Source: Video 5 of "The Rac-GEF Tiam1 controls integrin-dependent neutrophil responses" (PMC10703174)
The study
The authors use primary mouse bone-marrow neutrophils lacking Tiam1, compared with wild type and with cells lacking other Rac-GEFs (activators of the small GTPase Rac), to test what Tiam1 does in adhesion, migration, Rac signalling and bacterial killing.

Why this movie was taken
It is one of a set comparing Rac activity between genotypes on plain glass. This one is a Dock2–/– neutrophil (Dock2 is another Rac-GEF) carrying the Raichu-Rac FRET reporter. Single panel: live ratiometric TIRF-FRET, which sees only the basal cell surface close to the glass. Colour is the YFP/CFP ratio: white/red is high Rac activity, blue is low. Filming starts at first contact with the glass; one frame every 5 s for 10 min (120 frames). Scale not given; whether a stimulus was added is not clear from the text available.

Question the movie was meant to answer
In a Dock2–/– neutrophil on glass, how high is Rac activity at the basal surface, where is it, and how do it and the contact area change over time?

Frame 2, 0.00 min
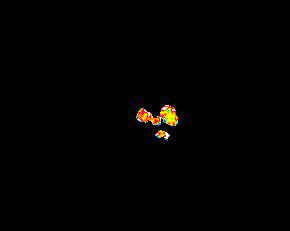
A neutrophil is beginning to hold on to glass, a step that normally depends on the small GTPase Rac. GEFs load Rac with GTP at the plasma membrane, and active Rac then drives branched actin assembly through WAVE and Arp2/3, pushing out the ruffles and lamellipodia that flatten the cell, while integrins anchor it. Rac-GTP also supports the oxidative burst. In other neutrophil studies Dock2 is a major Rac-GEF downstream of chemoattractant receptors (PMC6321979). This cell lacks it, so any Rac activity must come from other GEFs. Vav and P-Rex proteins are likelier candidates than Tiam1, because spreading neutrophils without Tiam1 kept normal basal Rac activity in other work (PMC10293741). Raichu-Rac reports the balance between GEFs and the GAPs that switch Rac off, here only in membrane close to the glass.

The cell has so far made only patchy contact: two larger footprints, one trailing a narrow extension toward the other, and a small separate one. These are probably ruffles or folds of one cell touching down, though the frame cannot exclude a second cell. Rac activity is already mid-to-high in all of them, somewhat lower inside the largest footprint, so losing Dock2 has not abolished it at first contact. The extreme values along the edges are less trustworthy, because thin membrane gives noisy ratios. The test is whether this activity lasts and the footprints merge and spread.

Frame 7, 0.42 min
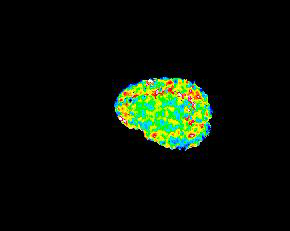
The Dock2-deficient neutrophil has gone from tentative touch to fast spreading. The separate footprints fused within about 15 s, which supports one cell touching down at several points, and the continuous contact then advanced outward along most of its margin, reaching between eight and nine times the starting area by 25 s. Such broad advance suggests actin-driven lamellipodial spreading with integrin anchorage, so Dock2 is not essential for it here. That agrees with other work, in which initial spreading on integrin ligands needed P-Rex1 and Vav1 but not Dock2 (PMC10293741).

As the base flattened, Rac activity per unit membrane fell, most clearly in the centre, from high to intermediate or low. GAPs may be switching Rac off there, or new contact may be diluting a limited active pool; total basal Rac-GTP need not have dropped. High activity now persists as patches and a broken arc set in from the margin, perhaps where other GEFs still act behind the lamellipodium. The arc's speckled extremes, however, suggest weak signal where membrane lifts off the glass, and the low outermost rim could reflect edge motion between channels.

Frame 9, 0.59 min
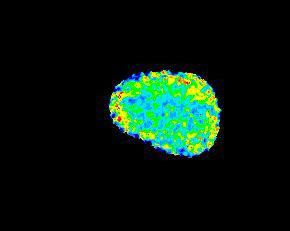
The neutrophil is still spreading in nearly all directions while Rac signalling at its base winds down from the first-contact peak. Its contact grew by roughly 40% in 10 s, slower in relative terms than the initial burst. The notch on one flank closed and the opposite concavity grew shallower, so the cell is flattening without choosing a front.

The middle of the base, already on glass, dropped further from intermediate to fairly low activity. Adding new membrane at the margin cannot by itself explain that; probably GAPs now outpace the remaining GEFs there, or inactive reporter is mixing inward. Moderate-to-high activity remains in patches near the margin, where residual GEFs could support lamellipodial actin.

The inset arc shifted outward, broke up and largely faded as the edge advanced. That fits a short-lived Rac zone following the lamellipodium, but equally lifted membrane settling onto glass and losing its noisy extremes. Continued spreading shows that a high basal average is not needed at this stage.

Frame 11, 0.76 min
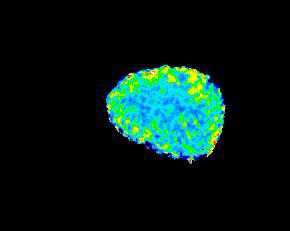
The neutrophil's spreading is slowing as Rac activity at its base keeps falling. Contact area grew by only about 15% in 10 s, against roughly 40% before. Advance is now less even: several stretches of margin still creep outward, but the shallow concavity barely moved. Slower growth fits weaker Rac-driven actin pushing, though rising membrane tension or firmer adhesion could also brake the edge, and the movie cannot separate these.

Low activity has extended across the centre and toward both ends, where the strong marginal patches thinned. With so little membrane added, dilution is an even weaker explanation; GAPs outpacing the remaining GEFs is probably the main one.

One moderate-to-high patch stayed almost fixed relative to the glass while the nearby edge advanced past it. This persistence argues against pure noise and suggests locally sustained GEF activity, perhaps at adhesions. A tiny spike appeared at the margin and lasted, possibly a thin protrusion, but its extreme ratio is unreliable.

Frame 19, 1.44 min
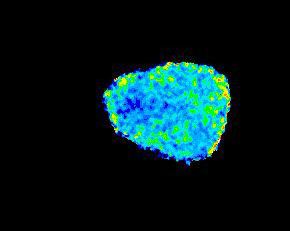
The Dock2-deficient neutrophil is nearing the end of its spreading, and Rac activity at its base is becoming both lower and more unevenly distributed. Contact grew only about 13% in 40 s, mostly in the first 15 s as one broad shoulder pushed out; that edge then crept and stalled.

The patch I called nearly fixed proved temporary: it broke up and extended inward, briefly raising central activity until about 1.2 min, then faded to intermediate activity by about 1.4 min, which argues against a stable GEF site. High activity then appeared as a narrow band at the stalled margin nearby. If real, Rac there is probably driving ruffling or actin turnover balanced by membrane tension rather than net advance, though thin edges distort the ratio; the surviving spike has flipped from extreme to low.

Near the opposite end, a very low spot appeared, lasted, then gave way to a broader low-activity area. GAPs may dominate there, or membrane may have lifted locally. This hints at asymmetry, but the cell has not polarised or begun to crawl.

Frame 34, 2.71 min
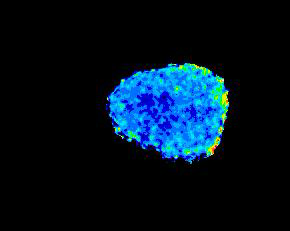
The Dock2-deficient neutrophil has stopped spreading and lost about 7% of its contact, while Rac activity across most of its base fell further and then levelled off. Very low activity appeared in the middle from about 1.7 min and spread quickly between 2.2 and 2.4 min, and activity along the narrower end faded; since then neither contact nor average activity has changed much. Because the footprint was not growing, dilution by new contact cannot explain this fall. GAPs probably outpaced the remaining GEFs until the two came into balance. Faster YFP than CFP bleaching could lower the ratio everywhere, but would not by itself stop at a plateau.

Activity stays high in a band along the broad end, strongest at one corner. It has lasted over a minute without advancing that edge, so residual GEFs may be maintaining ruffles or adhesions there, although edge artefacts remain possible. The narrower end and the far shoulder of the broad end have drawn back a little, and one flank has become ragged, as if weakly supported membrane is lifting.

The earlier low area near the narrow end was not a lasting sign of polarity: it shrank as low activity became mainly central. The marginal asymmetry is more persistent, but the cell is not crawling.

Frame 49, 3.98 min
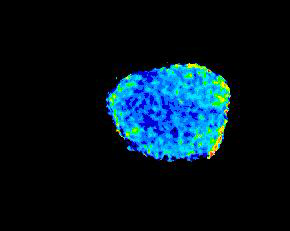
The Dock2-deficient neutrophil is holding its spread contact and partly restoring Rac activity around its periphery, so the earlier decline was not a one-way shutdown. The ragged flank re-extended and filled its shallow indentation, recovering roughly 5% of the contact area; the previous loss of contact was therefore temporary.

Near the narrow end, Rac activity rose from about 3.1 min, first along the flank and later at the tip, in patches that keep shifting. Some lie well inside the margin, which makes pure edge noise less likely. Activity also spread inward from the broad end's shoulder after about 3.5 min, while its opposite corner stayed high without advancing. Such local rises weaken bleaching as the main cause of the earlier fall. Residual GEFs are probably firing transiently at adhesions or ruffles.

The centre remains low, probably GAP-dominated. With Rac now active at both ends, the cell looks less polarised, and it still is not crawling.

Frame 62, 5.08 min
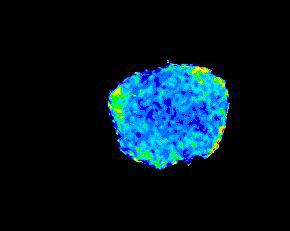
The Dock2-deficient neutrophil is making small, local protrusions where Rac turns on briefly, so its stable footprint hides continual remodelling of the margin. Next to a Rac-active patch on the flank near the narrow end, a lobe pushed out by about 4.15 min. Moderate-to-high activity then occupied its base until about 4.75 min and faded as the flank filled in. A second bulge then grew further along this side, with moderate activity inside it. This sequence fits residual GEFs driving short bursts of actin assembly, with GAPs ending each one, though Rac may also respond to fresh adhesion. A low-ratio seam along the first lobe disappeared by 4.92 min, possibly a fold settling onto the glass.

Membrane between the new bulge and the broad-end corner drew back, leaving a notch, so net contact grew only slightly. The broad-end band, previously persistent, has broken into patches, while the narrow end brightened despite retracting slightly. High Rac therefore does not always mean advance, and no stable front has emerged.

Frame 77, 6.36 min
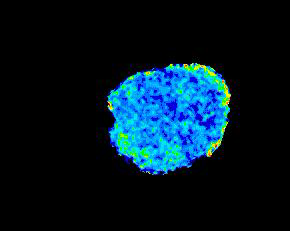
The Dock2-deficient neutrophil is shifting its Rac activity from the narrow-end tip to the adjoining flank and extending its contact there, so its remaining Rac signalling can still support local protrusion. By 5.34 min this flank had advanced as a small shoulder with moderate-to-high Rac patches at its base. The shoulder merged with the neighbouring bulge by about 5.7 min, and the merged margin kept moving outward, adding roughly 6% to total contact by 6.36 min. Rac and advance appeared together, so the order of cause is unresolved. By 6.36 min the activity sits behind a low-ratio rim, probably GAP-dominated or thin, loosely attached membrane.

The tip lost most of its broad active zone, and a notch opened between it and the advancing flank by 5.5 min and persisted, probably where actin support or adhesion failed. The earlier notch beside the broad-end corner partly filled.

The broad-end breakup was temporary: its corner stayed high and activity spread again along that margin, with little advance. With competing active regions and a low centre, the cell still has no single front and is not crawling.

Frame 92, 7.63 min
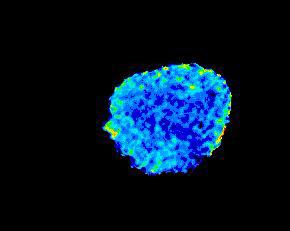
The Dock2-deficient neutrophil is reusing its narrow end as a site of protrusion while Rac activity over most of its base falls again. The flank's active band spread toward the margin by 6.53 min, then dispersed by about 7.0 min, probably as GAPs outpaced residual GEFs. The neighbouring notch nearly filled over the same period, so the local failure of support I suggested was temporary.

A small Rac-active focus lasted at that junction from about 7.0 to 7.4 min. A short, pointed protrusion with moderate-to-high activity then pushed beyond the former margin next to it. Rac therefore probably helped initiate this outgrowth, although a membrane fold could have produced the earlier signal. The lower flank drew back as this happened, so total contact changed little.

Beside the broad-end corner the reverse pairing appeared: from about 7.0 min the notch filled with advancing membrane whose Rac activity was very low, while the active corner itself stayed put. Rac may act there only briefly, or the edge may be settling onto the glass without a new push. Low activity also broadened across the centre, and tiny spots toward the broad end fell to the bottom of the ratio scale by 7.63 min, where Rac is lowest or membrane has lifted.

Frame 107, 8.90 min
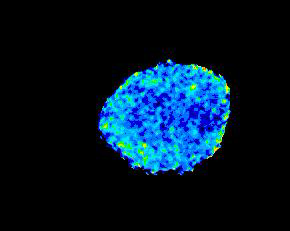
The Dock2-deficient neutrophil has turned the pointed protrusion into a broad, tapered narrow end, through advance and partial retreat. By 7.88 min the Rac-active streak lay along the point's side and the adjoining flank was filling outward. By 8.2 min the streak had dispersed into patches behind a mostly low-ratio rim, so Rac is probably most active early in this push and is then shut off by GAPs. The flank drew back by about 8.5 min despite active patches at its base, then partly refilled. A focus re-formed just behind the tip by 8.73 min as the tip rounded, but the net gain in contact is only about 4%.

Beside the broad-end corner, the low-activity margin advanced further, forming a lobe by about 8.2–8.5 min that stayed among the least Rac-active parts of the base apart from its thin edge. It drew back partly by 8.9 min. So this cell can extend contact where little Rac activity is detectable, while the neighbouring corner stayed high without advancing until about 8.5 min and then weakened. Unsupported membrane settling onto the glass could explain such a weak lobe.

Low activity now lies nearer the broad end, a weak bias toward the narrow end that may not last. One interior focus near the broad end never moved, suggesting a stable adhesion or fixed non-Rac signal. The spots at the bottom of the scale did not grow into detachment.

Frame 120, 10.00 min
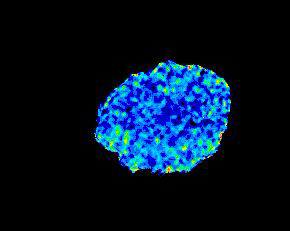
The Dock2-deficient neutrophil ends as it has behaved for minutes, well spread and remodelling its margin without crawling. The Rac patches on the narrow end's lower flank dispersed by about 9.2 min, and that flank drew back into a notch by 9.41 min, probably because actin support weakened. Meanwhile the adjoining tip, with a small active focus at its edge, advanced as a rounded lobe whose interior was mostly low-to-intermediate. The lobe then broadened toward the flank, partly filling the notch, and Rac foci reappeared at its edge and base by 9.83 min, so here activity also follows advance. Total contact rose by only about 3%.

Average Rac activity at the base sank to its lowest level at about 9.75 min. The broad-end margin regained strong patches without advancing, and low activity re-centred, so the Rac bias toward the narrow end did not last. Net advance has been one-sided all the same: since about 4 min the narrow end and its lower flank gained nearly all the new contact while the broad end held its place, so this is lopsided spreading rather than migration. The interior focus I called stable faded between 9.15 and 9.3 min, so it was neither permanent nor fixed background. The final cell-wide mottling probably reflects noisier signal. Residual GEFs thus sustain spreading and local bursts without Dock2, but build no lasting front, in line with the failure of Dock2-deficient neutrophils to polarise on glass in other work (PMC10293741).

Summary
Neutrophils flatten onto a surface when Rac-GTP drives actin assembly and integrins anchor the new contact; GEFs and GAPs set how much Rac is active. This Dock2-deficient cell touched the glass at separate, Rac-active points (0.00 min), which fused within about 15 s into one expanding base. Fast spreading was over by about 1.4 min. Rac activity per unit membrane fell throughout, especially centrally, and levelled off at about 2.4 min, when contact had shrunk by about 7%. Contact then grew slowly by about a quarter up to 10 min, nearly all of it at the narrow end and its lower flank, which repeatedly protruded and withdrew. Rac recovered modestly near the margin by about 4.4 min, then declined again, rising and falling in local patches. The broad end often stayed Rac-active but barely advanced. The cell never kept a single front or crawled. Other GEFs can therefore support spreading and local Rac activity without Dock2. The movie does not identify them; in other work P-Rex1 and Vav1, but not Dock2 or Tiam1, were needed for initial spreading on integrin ligands (PMC10293741).

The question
The movie answers most of it in relative terms. Basal Rac activity is mid-to-high at first contact (0.00 min), intermediate-to-low with marginal patches by 0.76 min, and mostly low afterwards (3.98, 6.36 and 10.00 min). It is usually highest near the margin, particularly the broad end and the changing narrow-end flanks, and lowest centrally. Contact rises steeply within the first minute, dips, then grows slowly, ending about a third larger than at 0.76 min and nearly a fifth above its first peak.

The companion wild-type movie gives context. That cell stayed on a small, very Rac-active contact for over a minute before spreading. Its ratio also fell as it spread, but then held near the upper middle of the colour scale, roughly twice as high on that scale as in this cell if both are displayed alike. It later pushed out a Rac-rich front, drew out a tail and shifted position by about half a cell length. This fits the legend, which describes reduced Rac activity without Dock2, and other work in which Dock2-deficient neutrophils had low basal Rac and failed to polarise on glass although they spread (PMC10293741). The wild-type plateau makes bleaching a weak explanation for the low level here. Absolute activity remains uncertain: this movie shows no calibration, thin edges distort ratios, and these are single cells.

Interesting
1. Rac activity and edge advance can separate in both directions. The broad-end corner stayed high from about 1.4 to 8.5 min with little advance, so Rac may sustain ruffling or adhesion turnover there. Right beside it, a lobe with very low Rac activity advanced between about 7.0 and 8.5 min and then partly withdrew. Confidence is moderate for the separation and low for its cause. Imaging Raichu-Rac alongside actin, adhesion and membrane markers, with a Rac-insensitive reporter, would test it.

2. Narrow-end protrusions came with brief Rac bursts. A focus preceded the point at about 7.6 min, but activity also followed the later lobe, so Rac may both start pushes and respond to new adhesion. Confidence is low to moderate. Edge-velocity cross-correlation in many cells and local optogenetic Rac activation would test the order.

3. Rac fell while spreading continued (0.4–0.8 min), which could mean GAP feedback triggered by adhesion. The wild-type cell's ratio also dropped as it spread, so the fall itself does not need Dock2 loss; what differs is the low level at which this cell settled. Confidence is moderate for the fall and low for the mechanism. GAP-deficient neutrophils, integrin blockade and bleaching-corrected, non-responsive Raichu controls would test it.

